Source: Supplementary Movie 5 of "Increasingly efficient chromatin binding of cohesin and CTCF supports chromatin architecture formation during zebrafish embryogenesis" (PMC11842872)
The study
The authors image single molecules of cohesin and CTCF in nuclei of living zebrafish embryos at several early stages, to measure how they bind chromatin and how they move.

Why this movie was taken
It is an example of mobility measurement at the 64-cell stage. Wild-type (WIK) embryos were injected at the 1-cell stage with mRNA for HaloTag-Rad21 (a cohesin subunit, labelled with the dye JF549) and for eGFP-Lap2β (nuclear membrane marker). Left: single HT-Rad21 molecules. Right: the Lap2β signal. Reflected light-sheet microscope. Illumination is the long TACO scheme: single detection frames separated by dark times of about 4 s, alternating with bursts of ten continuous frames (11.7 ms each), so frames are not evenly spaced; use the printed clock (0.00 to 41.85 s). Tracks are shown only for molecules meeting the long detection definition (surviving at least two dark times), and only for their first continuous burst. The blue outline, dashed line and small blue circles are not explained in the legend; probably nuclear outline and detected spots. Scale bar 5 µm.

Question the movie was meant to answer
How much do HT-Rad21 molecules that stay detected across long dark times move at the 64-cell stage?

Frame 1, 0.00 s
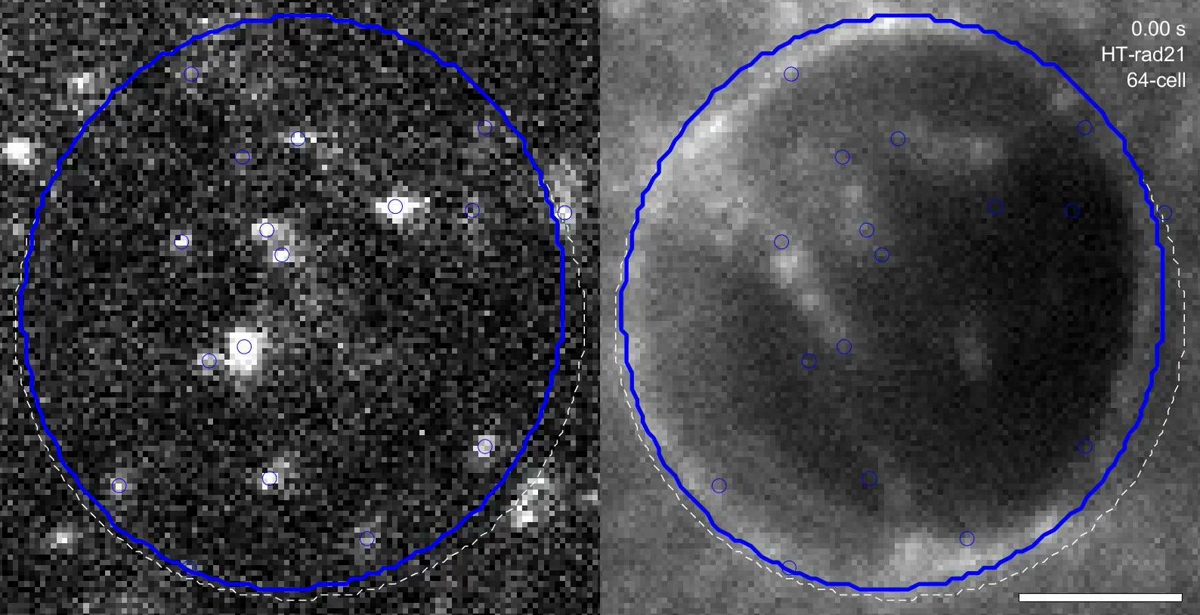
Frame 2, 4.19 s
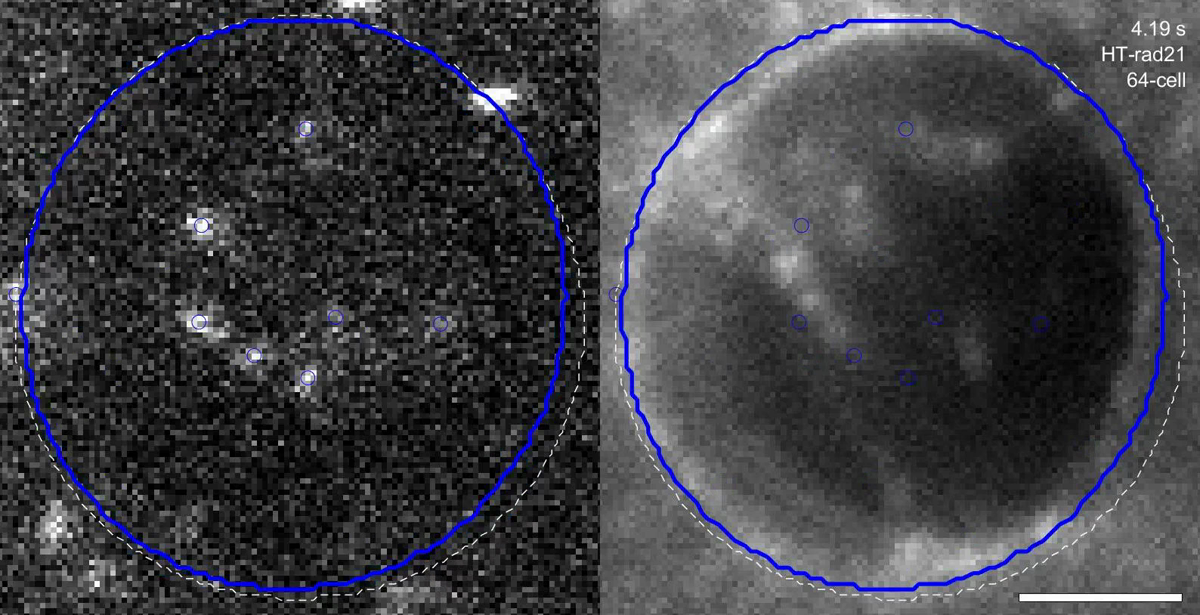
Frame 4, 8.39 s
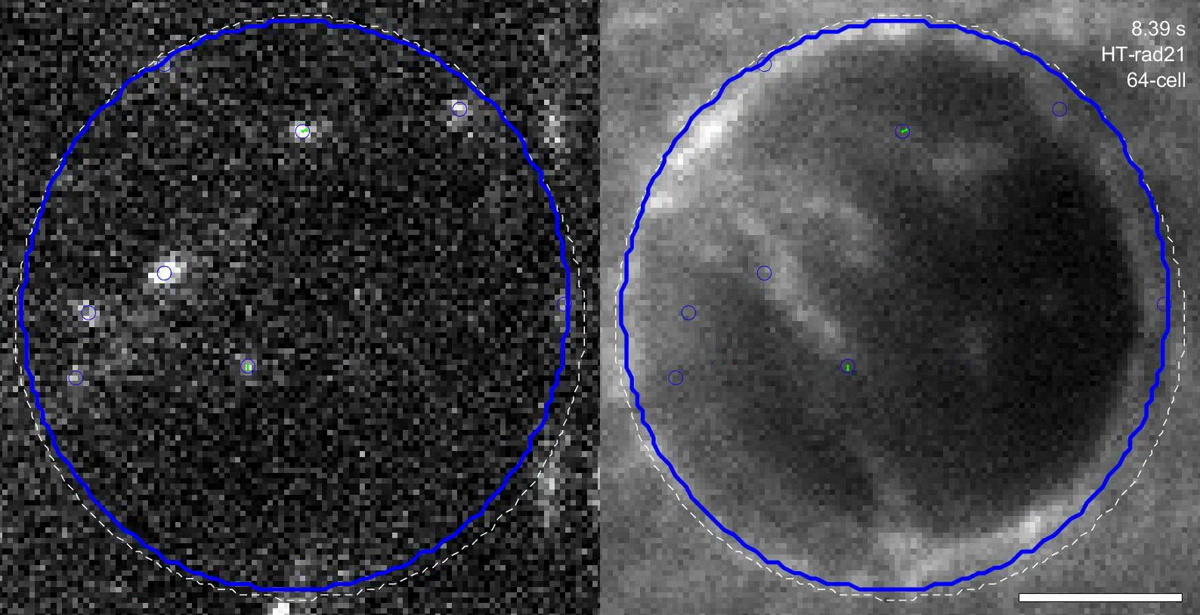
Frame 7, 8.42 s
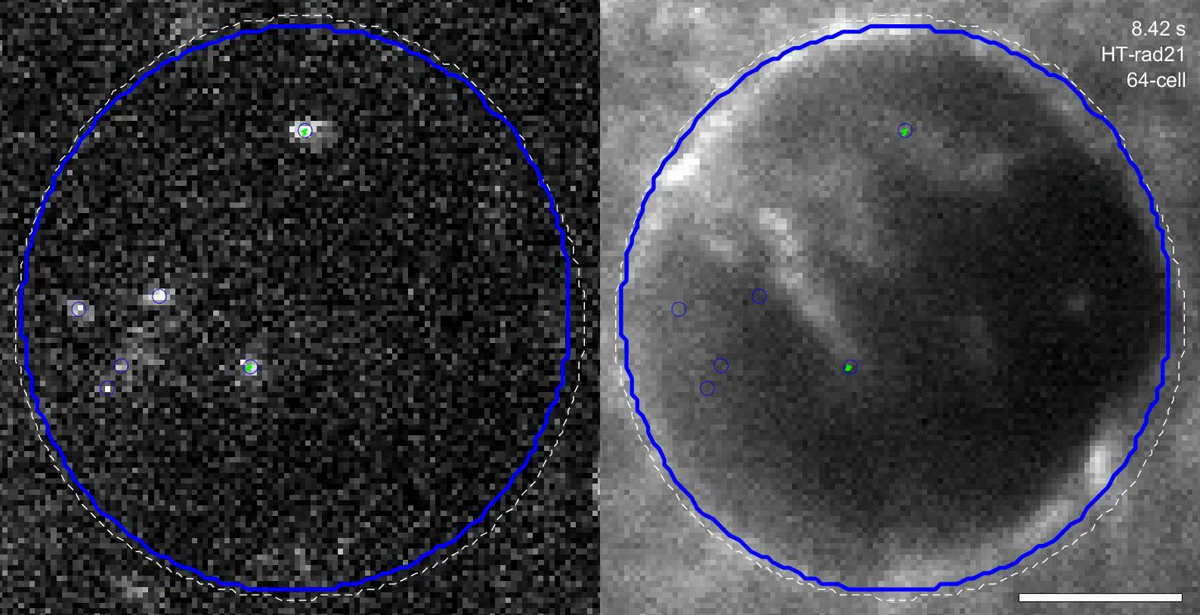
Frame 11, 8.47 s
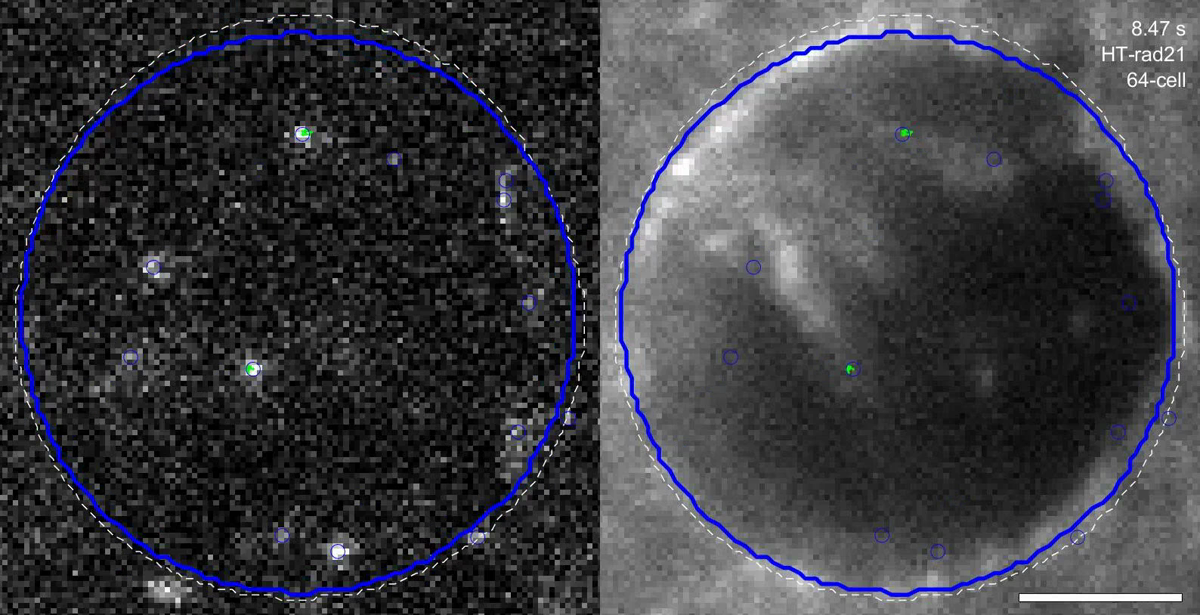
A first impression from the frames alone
The longest-dwelling Rad21 sits at the end of an internal nuclear membrane structure throughout the movie. Seen: at every sampled time a Rad21 detection lies near the lower tip of the Lap2β streak, although that streak changes thickness and outline. In the bursts it is the stillest emitter, while other spots in the interior move or vanish. Known: Lap2β binds chromatin-associated proteins at the inner nuclear membrane, and karyomere fusion can leave internal membrane. Inference: chromatin tethered to an infolding or karyomere remnant could give cohesin an unusually stable, low-mobility site. If so, long-dwell selection in early embryos would partly sample membrane-attached chromatin. It is a single site, and Lap2β is refreshed only about once per cycle.

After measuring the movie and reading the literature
Long-lasting cohesin spot near an internal membrane fold
In one early zebrafish nucleus a slow cohesin spot was found within about a micrometre of an internal nuclear-membrane streak in all 11 sampled cycles over 42 seconds, but it did not visibly move with the streak, and whether it is attached or there by chance was not settled.

The tests an attachment claim needs came out against it or could not be run. The spot does not move measurably with the membrane streak (r = 0.15 and 0.08 over 10 steps; the registration recovers imposed shifts). Rotating its trajectory about the nuclear centre gives equal or closer proximity at 31% of angles. Depth cannot be tested: one plane, about 3 µm light sheet.

What is seen is simpler. Early zebrafish nuclei are crossed by internal Lap2b-positive folds, and in this 64-cell nucleus one cohesin site lies near the end of such a fold. It is detected in 36 of 38 frames and 11 of 11 cycles. It is the stillest linked emitter, with mean jumps of 93-114 nm, though another green track nearly ties in the first burst. Its distance to segmented Lap2b is 0-0.93 µm, against about 2 µm for random interior points. "At the tip throughout" is too strong: it touches the mask in 3 of 11 pairs and is 0.6-0.9 µm off in 5. It also steps 0.16-0.75 µm between cycles, and frames 13 and 27 show more than one detection nearby, so a single molecule is not established.

The right panel misleads. Eleven Lap2b images are stretched evenly over 38 unevenly spaced frames, so the fold seems to change within milliseconds. Movie 6 switches at the same frames, and the table gives one Lap2b exposure per cycle. I re-paired images with cycles before testing.

Central position already predicts much of this: the paper reports long-bound cohesin densest at the nuclear centre before ZGA, and this fold ends centrally.

One lead survives weakly. Across Movies 3 and 5, 6 of 7 long tracks start within 0.5 µm of an internal fold (4 of 7 at a stricter threshold), p 0.011-0.016 against radius-matched points if independent. Without the Movie 3 tracks that share a fold, p is 0.09-0.13, and the question was chosen after looking. In Movie 3 other detections sit at the random level (percentile 0.52), but in Movie 5 they are also closer than random (0.36). One of 5 short tracks in Movie 7 is near a fold. Shield-stage long tracks need no such streak. In the Fig 2d nucleus about 1 of 3 long-bound points is near a fold by eye.

The proximity is real in this one nucleus; cause and attachment are untested. Neither the source passages read nor my searches report a fold relation. Supplementary Fig 24 was read only as a legend. I give the membrane reading about 15%; fold distances in the authors' 33 pre-ZGA long TACO movies (80 tracks), with Lap2b z-stacks, would decide it.

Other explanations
(1) Membrane-associated chromatin gives stable, long-detected cohesin (about 15%). FOR: the 6 of 7 count above; in Movie 3 the 257 other detections average 1.94 µm, percentile 0.52, and 19% are within 0.5 µm. AGAINST: no co-movement; failed rotation test; shared folds; the upper Movie 5 track is 2.2 µm away at the stricter threshold and 1 of 5 Movie 3 tracks is ~2.7 µm away; in the Fig 2d nucleus only about 1 of 3 long-bound points is near a visible fold, by eye.
(2) Label stuck to membrane, an aggregate, autofluorescence or GFP bleed-through (about 5% together). FOR: proximity to membrane; broad bright blob in frame 1. AGAINST: usually a point-like spot; the left panel shows neither streak nor envelope, by eye. Brightness was not compared with other spots.
(3) Different depth (not exclusive). One plane, ~3 µm light sheet; contact in z is untested for every reading.
(4) Re-occupation by different molecules (not exclusive). Double detections at frames 13 and 27 allow it; random detections alone are unlikely to fill 11 of 11 cycles at ~2-15 detections per ~246 µm² (inference).

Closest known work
Nearest opened: PMC11842872 (source, read in passages): same molecules and movies, long-bound Rad21 slow and centrally dense pre-ZGA; left as new is only a tentative distance to internal Lap2b folds in two nuclei. PMC6283880 (opened in part): same group, single TF molecules in early zebrafish with eGFP-Lap2b; in passages read the marker serves for outline, cycle timing and volume. PMC4349088 (opened in part): Drosophila chromatin-envelope tethers pull envelope into the nucleus; supports attachment at internal membrane, but no cohesin dwell and another cell type. PMC9243388 (abstract only): review of nucleoplasmic reticulum. PMC10958841 (abstract only): B-type lamin loss promotes chromatin mobility; not cohesin or embryo folds. Seven searches gave no paper measuring long-bound cohesin against internal nuclear membrane; the zebrafish karyomere searches (28, 36) returned little relevant, so the gap is weakly tested.

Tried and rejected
Nuclear outline by connected pixels and ellipse fit failed; replaced in a check. Automatic streak tip is unreliable when the streak fragments (images 8 and 10: 2.8 and 3.1 µm), so distance to mask was used. Displayed pairing of the panels rejected for asynchrony. Rigid tether: no co-movement (registration control). Not run: volumetric depth, single-step bleaching, Movie 3 panel synchrony (its Lap2b image changes every frame, a check, but true timing was not checked).

